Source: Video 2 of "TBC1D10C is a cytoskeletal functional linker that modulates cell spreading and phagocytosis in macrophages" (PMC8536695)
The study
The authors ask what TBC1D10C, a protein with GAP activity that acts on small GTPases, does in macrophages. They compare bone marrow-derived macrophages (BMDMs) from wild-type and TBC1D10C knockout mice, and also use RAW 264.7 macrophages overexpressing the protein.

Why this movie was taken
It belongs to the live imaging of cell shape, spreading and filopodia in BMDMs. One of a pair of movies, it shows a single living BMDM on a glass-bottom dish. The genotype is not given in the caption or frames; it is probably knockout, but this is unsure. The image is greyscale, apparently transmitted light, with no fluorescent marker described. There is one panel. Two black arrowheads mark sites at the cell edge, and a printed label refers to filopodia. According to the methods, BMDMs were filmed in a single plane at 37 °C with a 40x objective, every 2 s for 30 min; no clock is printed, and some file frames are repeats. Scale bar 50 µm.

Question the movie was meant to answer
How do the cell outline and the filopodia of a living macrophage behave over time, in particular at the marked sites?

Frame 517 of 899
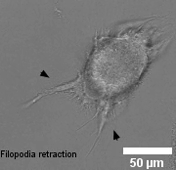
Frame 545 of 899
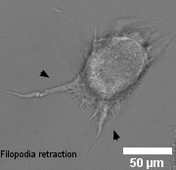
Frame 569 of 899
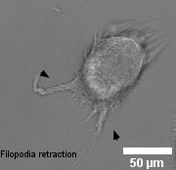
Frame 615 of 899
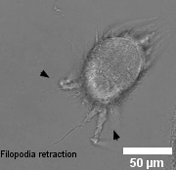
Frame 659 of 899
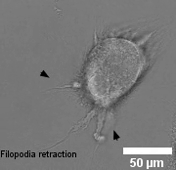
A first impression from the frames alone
Long processes are lost by hinging, folding into a hairpin or V, and collapsing into a knob, rather than by shortening along their axis. Seen: the upper process is straight at 459-462, bent at 488, has its arm standing upright at 565-569, is folded back at 591, a hairpin at 615-616 and a knob at 642-659. The longer lower process gains a side arm at 642, then a curl and a bulb. Its neighbour forms a V at 719 and is compacted by 737-745. Known: filopodial retraction is usually described as rearward actin flow plus disassembly, which shortens a process along its axis, although free filopodia that buckle and coil are reported in other cells. Inference: the distal adhesion fails, and the slack process then folds under stored twist, actomyosin pulling or membrane tension. Seeing the same sequence in all three long processes of one macrophage suggests a repeatable retraction mode. It matters for the study because the label 'filopodia retraction' may be reporting loss of adhesion rather than a change in actin turnover.

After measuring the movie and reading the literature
Macrophage feelers fold before being pulled in
Three long feelers of one macrophage bent sharply where a wide stalk met a thin tip, the tip swung round, and the folded or balled-up feeler was then pulled back along its stalk into the cell.

What cannot be tested comes first: there is no adhesion or actin marker, no 3D imaging and no inhibitor, so the cause of the folding is open. The contrast drawn by the reader, folding rather than axial shortening, came out against the reader: all three hinges or knobs also travel inward along their stalks.

The folding itself is real in 3 of 3 long processes of this one cell. In the upper process the shaft swings one way, reverses through about 210° and lies back on its stalk as a hairpin, which rounds into a knob. The longer lower process collapses to a bright spot, reappears as an arm pointing the other way and curls into a bulb. Its neighbour's nearly straight arm turns by about 120°, giving a V; a knob was not resolved there and the final frames are soft. Debris hardly moves, and the swings differ in time and direction.

Before or during hinging the stalk is wider than the shaft in 3 of 3, though the widths depend on threshold and eye-placed axes, and the arm later thickens. The lower knob moves at a median of 6.6 µm/min with a burst of 33 µm/min, assuming 2 s per frame.

The best account is that the distal part lets go while the stalk is still being pulled in. Detachment and pulling are inferred. Twist of the actin core or a softened segment could contribute; the upper arm's reversal argues against steady twist alone, and its early swing argues against a purely passive shaft.

The supplement names this cell as knockout and Video 1 as wild type. In Video 1, 2 of 3 processes followed bend and end as a knob or crumple, one crumples axially, and none shows the clear hinge-hairpin-knob sequence. Bending is thus not exclusive to the knockout, while the exact sequence has been seen in one cell only.

The paper reports 'detached filopodia that suddenly moved toward the cell body' and times them with straight-line kymographs. Figure 2d marks the lower process of what looks like this cell, and my vertical kymograph has a similar trace made by the fold; the match is by eye. The nearest opened paper, PMC8960877, already describes filopodia that sweep, bend, coil and shorten. What remains is a specific form of that in one macrophage, and a caution about what 'retraction velocity' measures.

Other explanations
1. Active twist or rotation of the actin core drives the swing: about 0.3 as an important contributor. For: large sweeps and knobs. Against as sole cause: the upper arm reverses, lower B reopens, no constant handedness; axial rotation cannot be tested in one plane.

2. Softened bundle segment kinks and collapses (growth-cone precedent, PMC9068697): about 0.25 as a contributor, compatible with the main explanation. For: hinge at a structural transition, 3 of 3. Against: no markers, other cell type.

3. Straight processes merely tilting through focus: about 0.03. In-plane turns above 100° with both arms visible (upper, lower B) exclude it for those two; lower A does include a blurred, probably out-of-plane phase.

4. Medium flow, stage drift or focus jump: about 0.05. Debris stable; swings differ in time and direction. Soft focus affects the end of lower B.

5. Purely axial shortening with no folding: excluded for these 3. Axial withdrawal as one component: seen in 3 of 3.

6. A knockout-only behaviour: about 0.05 for bending and knobs, since 2 of 3 wild-type processes showed them. Whether the clear hinge-hairpin form differs by genotype cannot be told from one cell of each.

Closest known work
NEAREST OPENED: PMC8960877 (passages; Leijnse 2022). Filopodia rotate, sweep, bend, buckle, coil and shorten with traction in several cell types. Same: bending and sweeping together with shortening. Differs: fluorescent actin, helical buckles. What is left as new: in 3 processes of one macrophage, a hinge at a wide-to-thin junction followed by withdrawal of the folded package.

PMC9068697 (passages): growth-cone filopodia bend at the cofilin-fascin transition and bundles kink and collapse near the base. Same: kink at a structural transition. Differs: neurons, molecular markers.

PMC3791455 (passages): J774 macrophage filopodia extend, retract and hook bacteria. No folding in passages read.

PMC6689027 (passages): myosin IIA supports filopodium tip adhesion; its suppression gives detachment. No folding in passages read.

PMC2910478 (opened): no match for fold, buckle, kink, bend or collapse.

Not opened, abstracts only: PMC3369929 (dendritic-cell filopodia pivot); PMC3605414 (filopodium stability theory).

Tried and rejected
Drift and focus as the cause: rejected for the folds, left open for the final blur of lower B. Repeated frames: no identical consecutive kept frames; only alternate frames were available. Automatic arm-angle picking failed in dim frames, so the angular kymograph was used; its hinges are eye-placed. Constant handedness as evidence of twist: not found. Knockout specificity: not supported. A permanently thin distal arm: not supported at later stages. Contour-length conservation: not measurable, because arms leave the plane or frame.

